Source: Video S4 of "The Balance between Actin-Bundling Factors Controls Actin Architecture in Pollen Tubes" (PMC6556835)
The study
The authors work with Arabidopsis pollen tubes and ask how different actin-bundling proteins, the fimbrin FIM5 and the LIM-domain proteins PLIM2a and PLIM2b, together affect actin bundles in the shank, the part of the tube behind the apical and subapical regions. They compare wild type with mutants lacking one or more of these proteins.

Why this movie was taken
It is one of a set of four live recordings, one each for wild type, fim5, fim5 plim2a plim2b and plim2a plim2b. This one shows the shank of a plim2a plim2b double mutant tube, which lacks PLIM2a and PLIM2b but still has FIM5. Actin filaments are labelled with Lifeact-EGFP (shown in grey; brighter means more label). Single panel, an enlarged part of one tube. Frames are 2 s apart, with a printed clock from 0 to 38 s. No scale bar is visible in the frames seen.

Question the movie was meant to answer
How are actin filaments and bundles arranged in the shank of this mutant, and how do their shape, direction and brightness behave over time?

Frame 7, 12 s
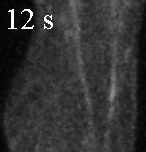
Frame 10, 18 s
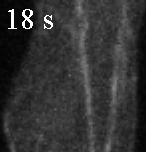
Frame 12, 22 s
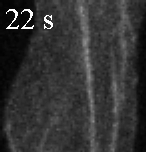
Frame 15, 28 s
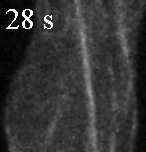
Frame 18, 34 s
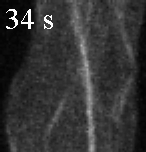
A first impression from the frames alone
One cable brightens almost continuously while its neighbour splits and fades. Seen: from 10 s the slanting cable gains Lifeact-EGFP contrast with little lasting change in width, while the neighbouring straight cable resolves into two strands (16-24 s) and its inner strand is reduced to segments by 28 s. The walls stay equally sharp. Established: crosslinkers and severing proteins act on bundles in the shank, and some crosslinkers bind cooperatively. Inference: this looks like winner-take-all coarsening. A dense cable may hold FIM5 and filaments better than a thin one when PLIM2a and PLIM2b are missing. Gain at constant width suggests tighter packing or added filaments below the resolution limit. The two cables could also be changing independently, or tilting through focus.

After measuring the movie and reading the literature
One actin cable brightens, mostly without draining its neighbour
In one pollen tube lacking two actin-bundling proteins, one actin cable gained about four times its label in under 30 seconds, but more than half of that gain came before the region beside it showed a net loss, and a cable simply rising into focus could not be ruled out.

Actin cables in the pollen-tube shank are crosslinked bundles that gain and lose strands. The first reader saw one cable brighten while its neighbour split and faded, and proposed winner-take-all coarsening through FIM5. The decisive test, summed intensity through a z-stack, cannot be run on this movie, and everything below concerns one cable in one tube.

The observation holds. The slanting cable rises from amplitude 27.5 at 10 s to 105 at 38 s, with fitted area up about fourfold and no lasting width trend. Saturation, repeated frames and global gain do not explain it. The neighbour drifts toward the wall, resolves into two strands, and its inner strand is nearly gone by 28 s. One detail fails: the right wall softens at 34-38 s.

The coupling is not supported. From 10 to 26 s the cable gained 301 units per row while the zone to its right changed by +8. From 26 to 36 s it gained 216 as the right zone lost 187. Thus 58% of the gain preceded any net loss there, although the neighbour's strand signal had begun to fall. Increments are negatively but not significantly correlated; one of seven lags gave p 0.01, uncorrected. A late transfer remains possible.

Ordinary bundle growth is favoured, at about 50%. One strand is seen converging on the cable from the upper left. In rows 16-44 the left flank lost 60 while the cable gained 129. But lower down the cable gained 167-222 with no matching left-flank loss, and right flanks mostly rose. The joining strand therefore accounts for only part of the gain. Unresolved filament addition is inferred, not seen.

Movement into focus is nearly as likely, about 38%. A 4.4-fold rise needs only about 1.7 axial-PSF sigma (calculation). Steady tube width argues against whole-tube drift but not against a cable moving inside it. Constant width near the optical limit does not show tighter packing (inference).

Other movies do not support a FIM5-specific cause. The dominant cable more than doubles in the one fim5 plim2a plim2b tube, with visible merging. WT shows a modest rise. An automated measure also found gains in fim5, so no clean negative exists.

The source paper shows these frames in Figure 3A h, with both cables traced, names WT bundling and debundling, and plots bundling frequency in Figure S7D. Figure 2 is static. A review describes catch-and-zipper bundling. What remains new is one descriptive time course.

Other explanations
(1) Cable rising into focus, about 38% as main cause. For: whole-length gain without a resolved lateral source; 4.4x needs only about 1.7 axial-PSF sigma if it ends in focus (calculation); late right-wall softening. Against: steady apparent tube width, no narrowing with brightening, visible strand joining. None excludes it, since a cable can move inside a stationary tube. (2) Winner-take-all transfer from the neighbour, about 6%. For: late balance +216 versus -187; right-zone strand signal falls from 183 at 10 s to 60 at 36 s as the cable rises; one lagged increment correlation, r -0.64, p 0.01, one of seven lags, uncorrected. Against: 58% of the 10-36 s gain came while the right zone total changed by +8; same-frame increments r -0.29, p 0.24 and r -0.32, p 0.17, negative but not significant; level correlation r -0.36, p 0.12; neighbour moves to the wall and is not seen joining. Absence of significance in 19 increments is weak evidence. (3) FIM5 retention or tighter packing, about 3%: untested because FIM5 is not imaged; strong gain in a FIM5-lacking triple mutant (1 tube) shows FIM5 is not required for cable gain. (4) Gain, bleaching or display change: not supported, image mean steady while other structures fade.

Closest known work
Nearest opened: PMC6556835 itself, same movie, bundling and debundling named and frequency plotted; left unreported are only the intensity time course and neighbour budget. PMC3426786 (passages opened): plant bundles form by catch-and-zipper and grow by elongation and end-association, citing Khurana 2010 (not opened); same process, cortical arrays rather than pollen shank. PMC6321563 (passages opened): pollen-tube bundle review describing long thick shank bundles; passages returned did not address competition between bundles. Not opened, abstracts only: PMC5404920 and PMC6557641, fimbrin competing with other actin-binding proteins in fission yeast; PMC8478941, crosslinker sorting in vesicles. What is new is one descriptive time course, not a new process.

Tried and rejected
Same-frame anticorrelation between cable and right zone: negative, not significant. Top-hat budget gave a smaller late right-zone loss than the raw budget (a check versus 36); both reported, raw used because top-hat depends on local background. Left strand as source of the whole gain: failed below the top band. Automated genotype comparison: non-specific. Traces at 0-8 s in lower rows jump to the neighbour, so baseline is 10-12 s. Lateral-position printout in a check is in straightened coordinates and uninformative. No micrometre values claimed. Eight literature searches returned no title or opening on cable-to-cable coarsening in pollen tubes; this is an open-access word search, not proof of absence.

